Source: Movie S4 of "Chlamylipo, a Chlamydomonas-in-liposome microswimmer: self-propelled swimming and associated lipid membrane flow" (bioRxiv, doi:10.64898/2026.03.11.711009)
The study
The authors enclose living green algae (Chlamydomonas reinhardtii) in giant lipid vesicles by a water-in-oil emulsion and centrifugation method, call the product "chlamylipo", and examine its motion, its response to light, its membrane shape and the flows in and around it.

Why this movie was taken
It belongs to the light-response experiment. Green LEDs (525 nm) face each other on either side of the sample, and the side that is lit is switched repeatedly. The observation light is filtered to wavelengths above 630 nm so that it should not itself steer the alga. Single-panel phase contrast, grey scale, 40x objective; the paper describes the cell body's chloroplast as visible inside a grey liposome. There is no fluorescence channel. The strain is not stated for this movie (wild types cc124 and cc125 were used in the study). Same chlamylipo as Fig. 2a and Movie S3. Played at 30x speed; many frames in the file are repeats. No clock and no light-side label is visible in the first and last frames. Scale bar 10 µm.

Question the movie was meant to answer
Does the position or direction of movement of the chlamylipo change when the side of the green light is switched, and if so, how consistently over repeated switches?

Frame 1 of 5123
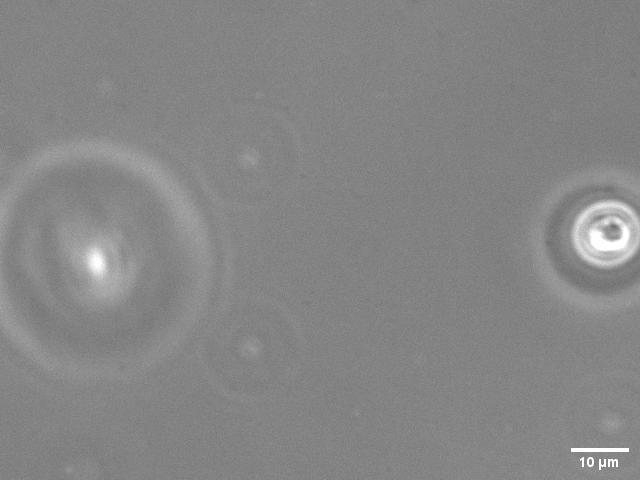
A chlamylipo is a living Chlamydomonas cell sealed with fluid inside a lipid vesicle. In free cells, two cilia beat in a breaststroke and the body spins as it swims, at about 1–2 Hz (PMC7617974). The eyespot, a carotenoid reflector over channelrhodopsins, therefore samples light from each side in turn. The resulting photocurrents and calcium entry rebalance the two cilia and steer the cell toward or away from light, depending on intensity and physiological state. Green at 525 nm should excite these receptors well, while the observation light above 630 nm should barely do so. Inside a vesicle, the cilia can move the whole assembly only by passing force outward through membrane flow or deformation. Switching the lit side tests whether the alga's steering survives that coupling.

A single frame shows no motion, and neither the lit side nor the cilia can be seen. Two bodies could be the chlamylipo: a compact, strongly contrasting core about 10 µm across, the size of an algal cell, within a rounded surround roughly 20 µm wide at the field's edge, or a blurred vesicle-like body nearly 40 µm wide with a bright interior. Defocus and phase halos make both sizes approximate. Both look round, with no obvious membrane protrusion. Later movement should identify the chlamylipo; this is the starting position.

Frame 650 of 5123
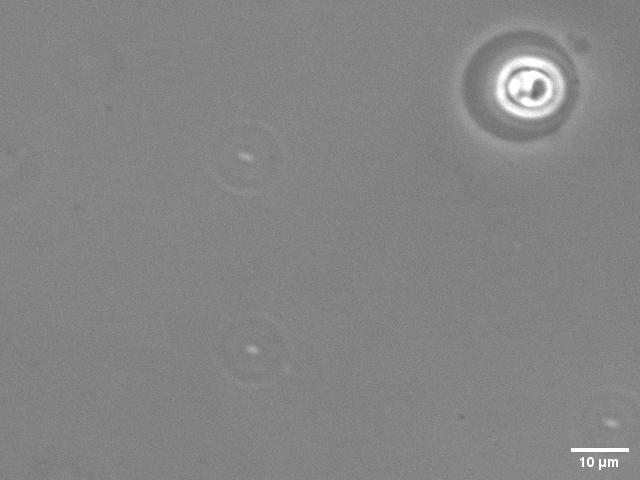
The alga is driving the whole vesicle and has already turned it around twice. The compact body is the chlamylipo; the large blurred body has left the field. The chlamylipo crossed about 87 µm toward one side, reversed near frame 307, came back about 81 µm, reversed again near frame 612 and has since gone about 8 µm along its first course. Small objects nearby stayed put, so bulk flow is unlikely to be carrying it.

Movie S3 shows the same chlamylipo on this same run at real speed, and the study says how it was lit. The light first came from the side the cell was swimming toward and was switched to the opposite side at 17.2 s, near frame 285 here. The first reversal follows about 1.5 s later, toward the new light, as positive phototaxis would. That light stayed on until at least about frame 593, so the second turn may answer the next switch, which is not recorded.

The vesicle looks round throughout, but a ciliary beat is too fast to follow here. In another chlamylipo filmed at high speed (Movie S5), the cilia push out brief membrane protrusions, so deformation and membrane flow both remain possible. The alga often sits about 1 µm toward the rear, and its internal pattern keeps changing, consistent with rotation inside.

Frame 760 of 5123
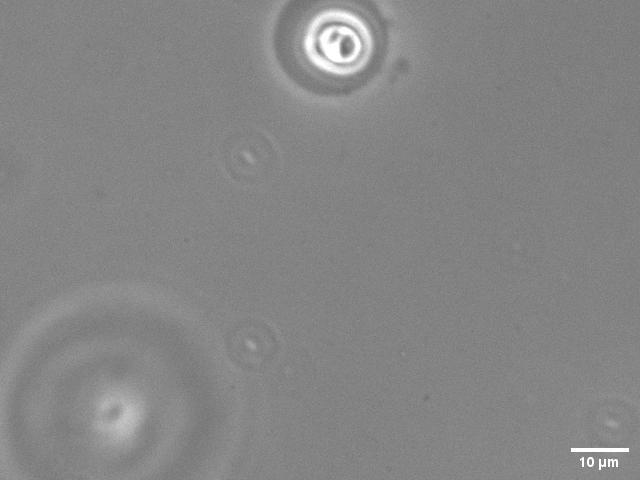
The alga keeps its vesicle on the course taken after its second turn. The chlamylipo travels about 33 µm further in the direction of its first crossing, with a slower sideways drift of about 8 µm. Its nearly even pace suggests sustained propulsion, so the second reversal has become a lasting change of heading. Small neighbouring bodies stay put, again arguing against bulk flow. Two turns along much the same axis strengthen the case for phototactic steering, although the lamp switch for the second is not shown.

The vesicle still looks round where visible, and the alga rides about 1.5 µm behind its centre. Dark specks accompany the trailing rim and shift along it. Front-to-rear membrane flow could gather them there, though simple adhesion or drag would also do so. The alga's internal pattern changes less than a full tumble would produce, and focus may contribute.

A large defocused body enters late. If it is one object in both sightings, it moves over ten times faster than the chlamylipo, suggesting a free-swimming alga; frame 1's blurred body may have been similar.

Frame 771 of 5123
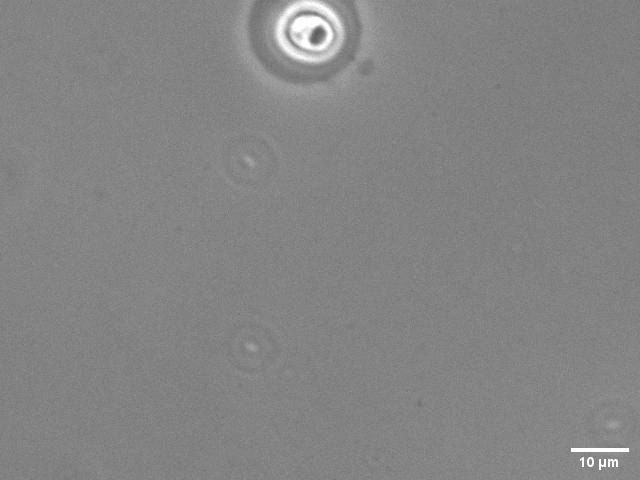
The alga is still pushing its vesicle along the same course, with no new reversal. The chlamylipo advances about 4.5 µm, in two similar steps, and drifts another 2 µm sideways while the small bodies nearby stay put. The alga remains about 1 µm behind the vesicle's centre. Its dark inner spot stays on the trailing side, while the smaller one beside it fades, which fits the cell rolling without turning around.

What seems to be one dark speck slides about 50° around the trailing rim. Membrane flow driven by the cilia could carry it, but specks elsewhere on the rim hardly move, so whole-vesicle rotation is less likely. The visible rim remains round.

The defocused body leaves toward the side the chlamylipo is heading, covering roughly 35 µm while the vesicle moves about 2.5 µm. That strengthens its reading as a free-swimming alga. The shared direction could reflect a common response to light, but a single crossing cannot show this.

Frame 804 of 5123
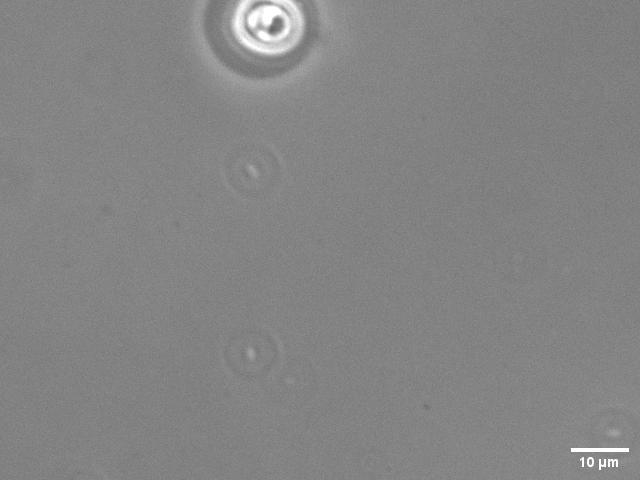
The alga is still carrying its vesicle along the same course, with no third reversal. The chlamylipo advances about 8 µm in fairly even steps, as expected from sustained beating without a stop or backward stroke, though the cilia remain invisible. The small bodies nearby all shift together by about 1.4 µm across this axis late on, probably a field shift or slight fluid drift. Relative to them, the vesicle's slow sideways movement continues for roughly 2.5 µm rather than turning back.

The alga lies about 1 µm behind the vesicle's centre, its dark spot still on the trailing side while bright and dark patches around it rearrange. Rolling about a steadily pointed axis would explain this, though focus also changes.

Two specks briefly show on the trailing rim, then fade. A blurred body just outside keeps pace with the vesicle before becoming indistinct, suggesting a tether or entrainment in the wake. The rim specks' brief appearance neither confirms nor excludes membrane flow.

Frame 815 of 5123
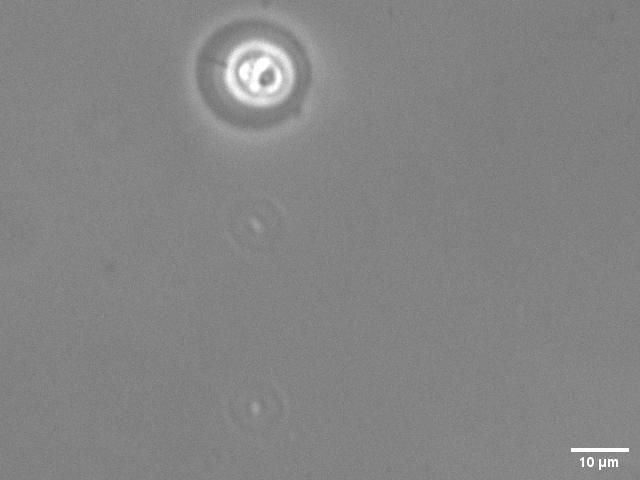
The alga keeps driving its vesicle along the same course, with no third reversal. The apparent 9 µm sideways jump is the field being repositioned, because the small bodies make the same abrupt move; a field shift is now also the likelier reading of the earlier 1.4 µm displacement. Relative to those bodies, the chlamylipo advances only about 2 µm and drifts sideways by less than 1 µm, roughly its earlier pace.

With the whole vesicle in view, it is about 20 µm wide and nearly round. The alga still sits about 1 µm behind its centre, its dark spot on the trailing side, as expected if it has kept its heading. A thin dark line runs from the alga toward the leading rim. It could be a cilium, though a lipid strand or fold would look similar. A small dark point on the trailing rim may be an attached speck or slight membrane protrusion; a focus change may have made both features easier to see.

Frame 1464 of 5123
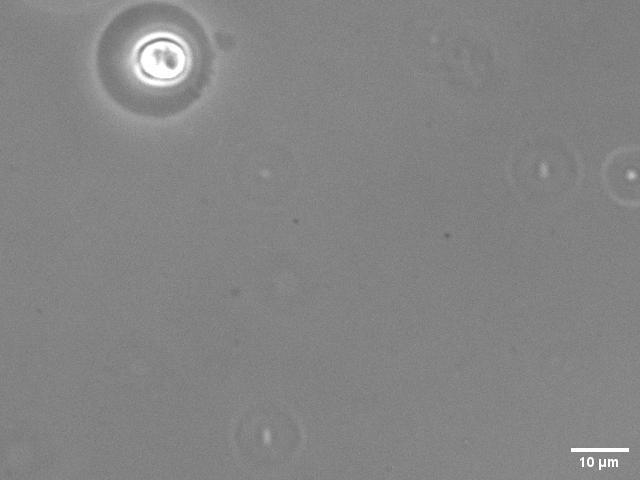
The alga has turned its vesicle around twice more, making four reversals along nearly the same axis. Measured against small bodies that hold still once the field has been repositioned, the chlamylipo made its third turn near frame 965, crossed about 80 µm, turned again near frame 1280 and came back about 57 µm. With the earlier turns near frames 307 and 612, the intervals are about 305, 350 and 315 frames. That rhythm suits timed light switching better than random turning, though the lamp remains unseen.

The alga reorients rather than backing up: its larger dark spot and its off-centre position, just over 1 µm from the vesicle's centre, switch sides to stay at the rear. The spot may be the pyrenoid at the pole opposite the cilia. Rim specks also reappear on the new trailing side, consistent with membrane flow or with the vesicle turning too.

A sideways drift of about 39 µm kept mainly one direction through both turns, then nearly stopped, so steering alone may not explain it.

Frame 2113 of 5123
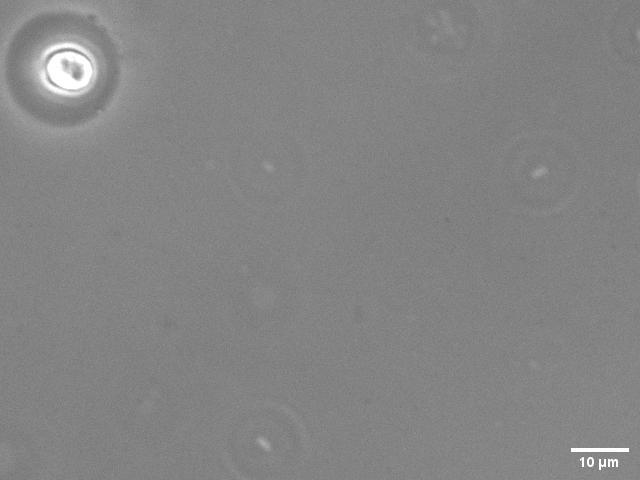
The alga has turned its vesicle around twice more, making six reversals along nearly the same axis. The chlamylipo turned near frame 1531, crossed about 87 µm, turned again near frame 1832, and came back about 85 µm while small bodies held still. Away from the turns it covered 32 to 36 µm per 108 frames in either direction, so propulsion resumes at similar strength each time. The still roughly regular turns, about 250 and 300 frames after the ones before, strengthen the case for light-driven steering, with the lamp unseen.

The sideways movement now reverses as well: about 19 µm one way on the outward trip and 18 µm back, much of it around the turns. This weakens steady drift as the main explanation and suggests curved U-turns, both bending in the same sense.

The larger dark spot again changes sides to stay at the rear, so the cell reorients rather than swimming backward. Rim specks mostly gather on the trailing side too, consistent with membrane flow or the vesicle turning with it.

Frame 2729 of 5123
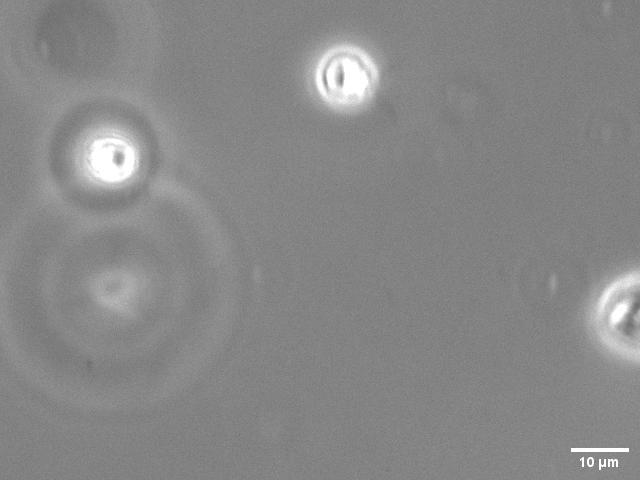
The alga has turned its vesicle around twice more, making eight reversals along nearly the same axis. The chlamylipo turned near frame 2143, crossed about 92 µm, turned again near frame 2467, and has come back about 81 µm, after allowing for a field repositioning of about 19 µm late on. Away from the turns it again covers 32 to 36 µm per 103 frames in both directions. Similar pace and roughly regular turns, a little over 300 frames apart, further favour light-driven steering, although the lamp stays unseen.

Sideways movement is now only about 3 to 5 µm per step and repeatedly changes sign, so the broad U-turns suggested earlier are not a fixed feature. The alga lies 1 to 2 µm behind the vesicle's centre on both legs, and its larger dark spot is at the rear on the return, so the cell again reorients rather than backing up.

Other alga-sized or defocused bodies appear and vanish, probably free swimmers at different depths. Some in the current view may simply lie in newly exposed field.

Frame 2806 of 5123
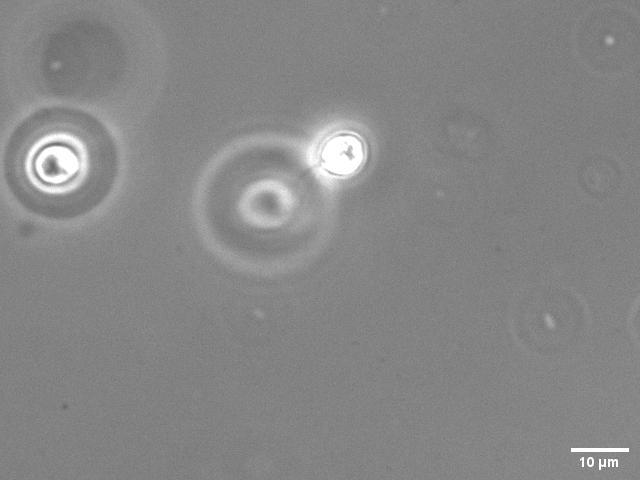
The alga turns its vesicle around a ninth time, and here the turn is seen in progress. After correcting for a field repositioning of about 7 µm, the chlamylipo advances roughly 12 µm, slows, nearly stalls along this axis around frames 2767–2780, then comes back about 4 µm. It moves about 6 µm sideways through the turn, making a tight arc. This reversal comes about 300 frames after the last, keeping the regular rhythm expected from a switched lamp, which remains unseen.

The alga's off-centre position shifts from one side of the vesicle to the other, again ending at the rear. A dark body just outside the rim swings about 115° around the vesicle, from the old trailing side toward the new one. A dark speck on the opposite flank of the rim seems to travel the other way round to the same new rear. Membrane flow sweeping both flanks rearward would do this, whereas a simple spin of the whole vesicle in the plane of view would not, though the speck's identity between sightings is uncertain and a tilting rotation is not excluded.

A nearby alga without a visible vesicle moves only locally. Fine lines projecting from the pole opposite its dark spot are probably cilia.

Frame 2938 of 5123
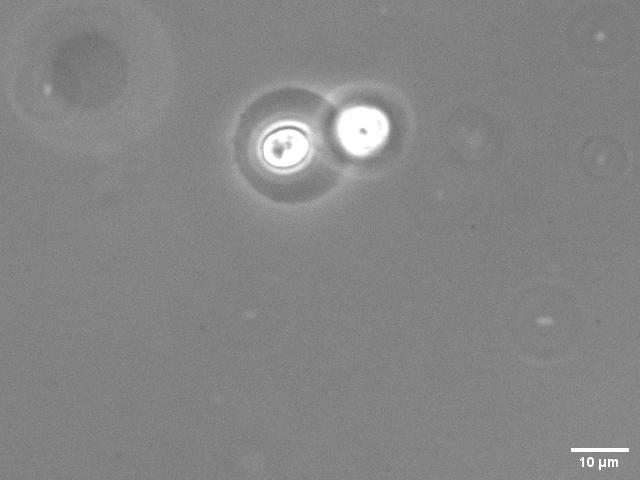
The alga has finished its ninth turn and is driving the vesicle steadily along the return leg. While small bodies hold still, the chlamylipo advances about 40 µm, starting with a shorter step and then covering 5 to 9 µm per 22 frames, close to the pace of earlier legs. Sideways movement is only a few micrometres and again changes sign. The alga stays about 1 µm behind the vesicle's centre with its larger dark spot mostly at the rear, while the patches around it rearrange, as expected if it rolls while holding its heading.

Specks scattered around the rim soon after the turn give way to one at the trailing pole, which fits membrane flow sweeping them rearward.

The vesicle's outline finally overlaps the neighbouring alga, probably at different heights. That alga shifts about 4 µm and blurs as the vesicle nears, so it may be nudged by contact or displaced fluid, or move itself. The vesicle shows no clear slowing or dent.

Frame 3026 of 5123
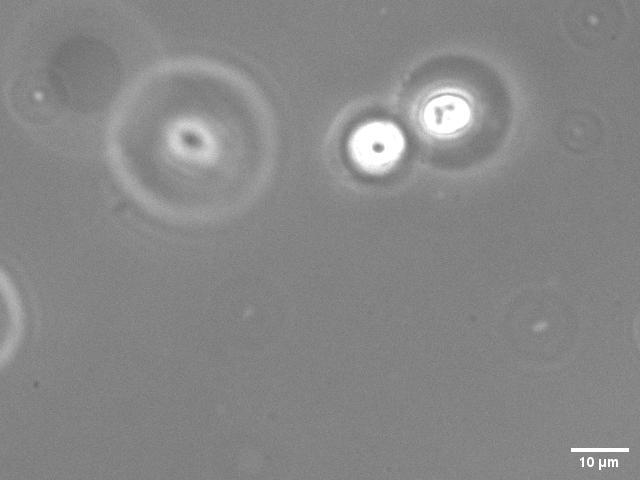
The alga keeps driving its vesicle along the ninth-turn leg, with no tenth reversal yet. Against small bodies that hold still, the chlamylipo advances about 28 µm and drifts 6 µm sideways. It averages the usual pace, although one step is shorter as it passes its neighbour. The enclosed alga stays 1 to 2 µm behind the vesicle's centre, so its heading probably holds.

The vesicle passes completely across the neighbouring alga, which reappears at the trailing side. The two must lie at different heights. The neighbour shifts only a few micrometres, first to one side and then to the other; fluid displaced by the vesicle could do this, as could its own movement. It is not carried along, and the vesicle stays round.

Several defocused bodies enter, probably free-swimming algae. If two are the same individuals in successive sightings, both travel the vesicle's way by about 35 µm while it covers under 4 µm. Parallel travel suits a shared light response, but their identities are uncertain and the lamp is unseen.

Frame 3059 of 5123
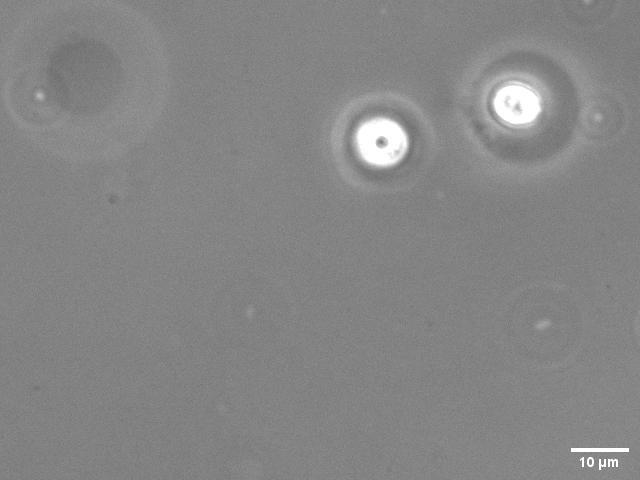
The alga keeps its vesicle on the ninth-turn leg, with no tenth reversal yet, though at about 300 frames per turn one is due soon. Against small bodies that barely move, the chlamylipo advances about 12 µm in four similar steps with little sideways drift, so propulsion stays steady as it clears its neighbour. That alga shifts less than 1 µm and is not dragged along.

The enclosed alga stays 1 to 2 µm behind the vesicle's centre. Its dark patches rearrange and the larger spot ends nearer the middle, consistent with rolling, though focus may contribute. Rim specks change position but stay on the trailing half, as membrane flow or vesicle rotation about the travel axis could produce.

Two defocused bodies cross the vesicle's way and leave. The clearer one covers about 36 µm in each of two steps, against 3 µm for the vesicle. This regularity strengthens its identity as one free-swimming alga. It also suggests how much speed enclosure costs, and the shared direction again suits a common light response.

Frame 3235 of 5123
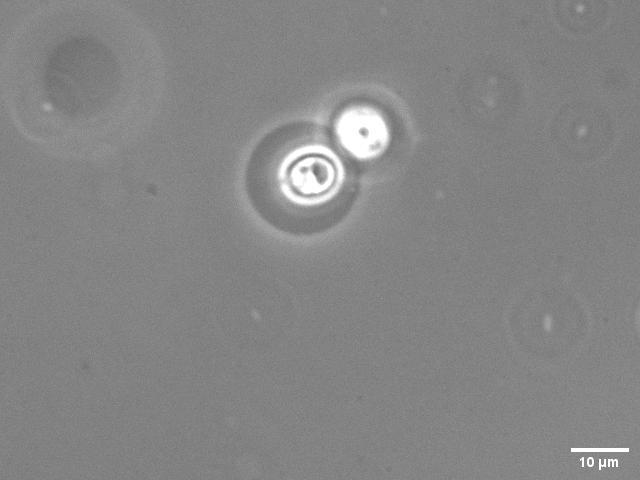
The alga turns its vesicle around a tenth time, on schedule. The chlamylipo gains only about 2 µm more on its old course, reverses near frame 3088, then travels about 41 µm back while small bodies hold still. This comes roughly 300 frames after the ninth turn, further favouring a response to timed light, with the lamp still unseen. Propulsion recovers quickly, to 8–10 µm per 29 frames, the usual pace.

Near the turn the alga looks rounder and sits almost at the vesicle's centre; it then settles about 1 µm behind, with its larger dark spot again on the trailing side. It may have pivoted partly out of the focal plane, reorienting rather than backing up.

The return course slants, adding about 12 µm sideways. The vesicle again crosses the neighbouring alga, whose image coincides with the enclosed cell's before reappearing behind, so the two lie at different heights. The neighbour moves about 3 µm along the vesicle's path and then sideways, from displaced fluid, glancing contact or its own motion.

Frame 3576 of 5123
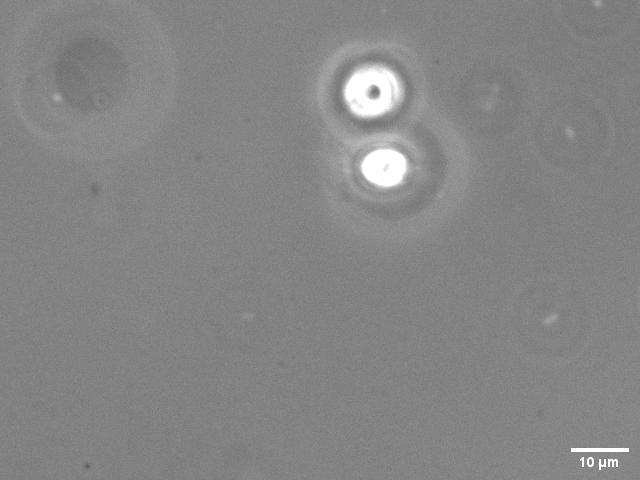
The alga turns its vesicle around an eleventh time, again close to schedule. Against small bodies that hold still, the chlamylipo travels about 38 µm further on its old leg, reverses between frames 3349 and 3405, near 300 frames after the tenth turn, and comes back about 54 µm. Through the turn it moves about 6.5 µm sideways. Each later step covers 17–19 µm per 57 frames, the usual pace, so propulsion returns quickly. The regular rhythm again favours timed light, still unseen.

By frame 3405 the alga already lies about 1 µm toward the new rear with its dark spot there, so it reoriented during the turn. Rim specks also change to the new trailing side, consistent with membrane flow or vesicle rotation.

In the last step the neighbouring alga shifts about 5 µm aside as the vesicle passes, while the vesicle moves about 2 µm the other way. Contact or displaced fluid probably pushes them apart, though the neighbour's own movement remains possible. The vesicle's blurrier rim there suggests a height change.

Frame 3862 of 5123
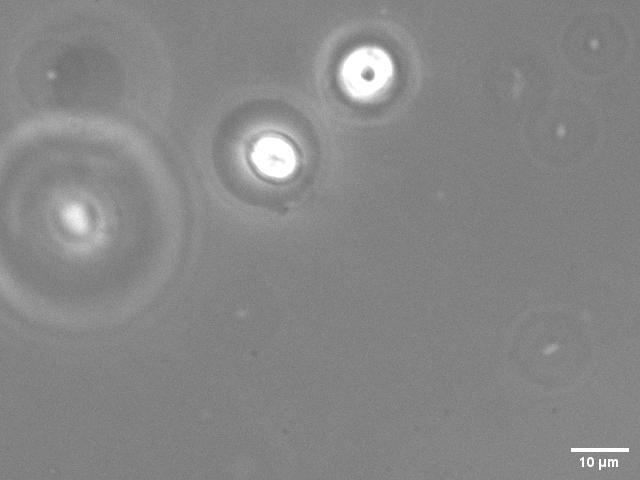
The alga turns its vesicle around a twelfth time, again about 300 frames after the last turn, keeping the rhythm expected of timed light, which stays unseen. The chlamylipo goes about 30 µm further, reverses between frames 3671 and 3719, and comes back about 50 µm. Steps shorten near the turn, then recover to 15–18 µm per 48 frames, the usual pace.

Before the turn the alga looks rounder, with its large dark spot near the middle, as if it were pivoting out of the focal plane. At frame 3719 the vesicle blurs while a dark round body far from it stays sharp, so the chlamylipo probably changes height while turning. After refocusing, the alga lies 1.5–2 µm behind the vesicle's centre, toward the new rear, where a rim speck also reappears.

The neighbouring alga shifts about 5 µm along the vesicle's course as it passes without overlap, so displaced fluid or its own movement is likelier than contact.

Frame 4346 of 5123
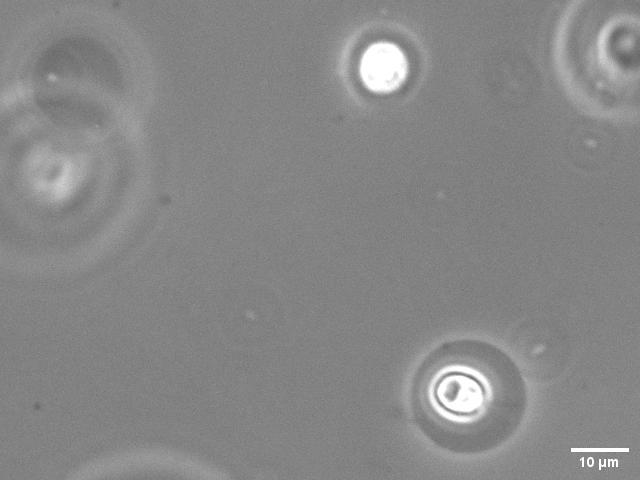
The alga steers its vesicle through a thirteenth turn, this time as a broad arc instead of a tight reversal. Against small bodies that hold still, the chlamylipo goes about 37 µm further on its old leg, starts bending sideways between frames 3943 and 4023, and reverses between 4023 and 4104. It then returns about 73 µm, having swung roughly 55 µm sideways by frame 4265. Bending begins near the expected 300-frame interval, but reversal comes somewhat late, so timing fits a light response that redirects the cell gradually. The lamp remains unseen.

Propulsion does not falter: each step from frame 3943 covers about 24–28 µm per 80 frames, the usual pace. At frame 4023, moving diagonally, the alga sits 1–2 µm off-centre with its dark spot toward the rear of its new sideways course. Both end at the rear of the return leg, and rim specks gather there too, consistent with membrane flow or vesicle rotation. Another turn is due, but none shows by frame 4346.

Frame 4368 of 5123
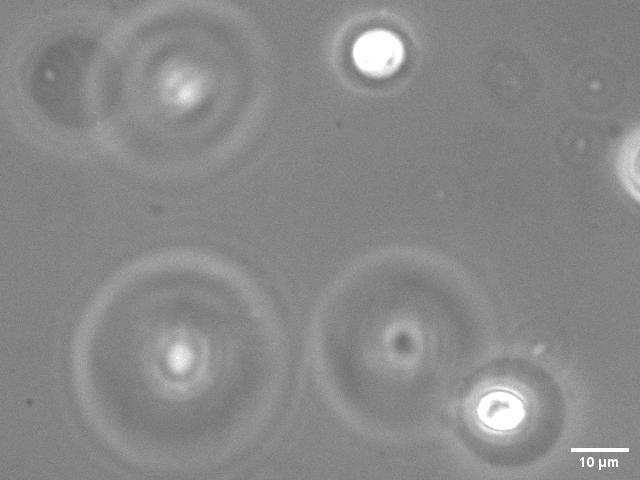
The alga keeps driving its vesicle along the same return leg. At about 300 frames per turn, the fourteenth reversal is due around now, but none has begun. Against specks that hold still, the chlamylipo advances about 7 µm and drifts nearly 3 µm sideways, the usual pace, with no slowing to announce a turn. The enclosed alga stays about 1.5 µm behind the vesicle's centre. Its larger dark spot starts at the rear, then spreads into an elongated patch nearer the middle, consistent with rolling, though the vesicle's rim also blurs and a height or focus change may contribute.

What seems to be one rim speck slides about 20° toward the rear, while others briefly show behind the trailing rim, as rearward membrane flow would produce.

Several defocused, probably free-swimming algae cross the field. One seems to move obliquely the vesicle's way, about 26 µm in all, but another moves mainly across its axis. This weakens the earlier inference that shared direction reflects a common light response.

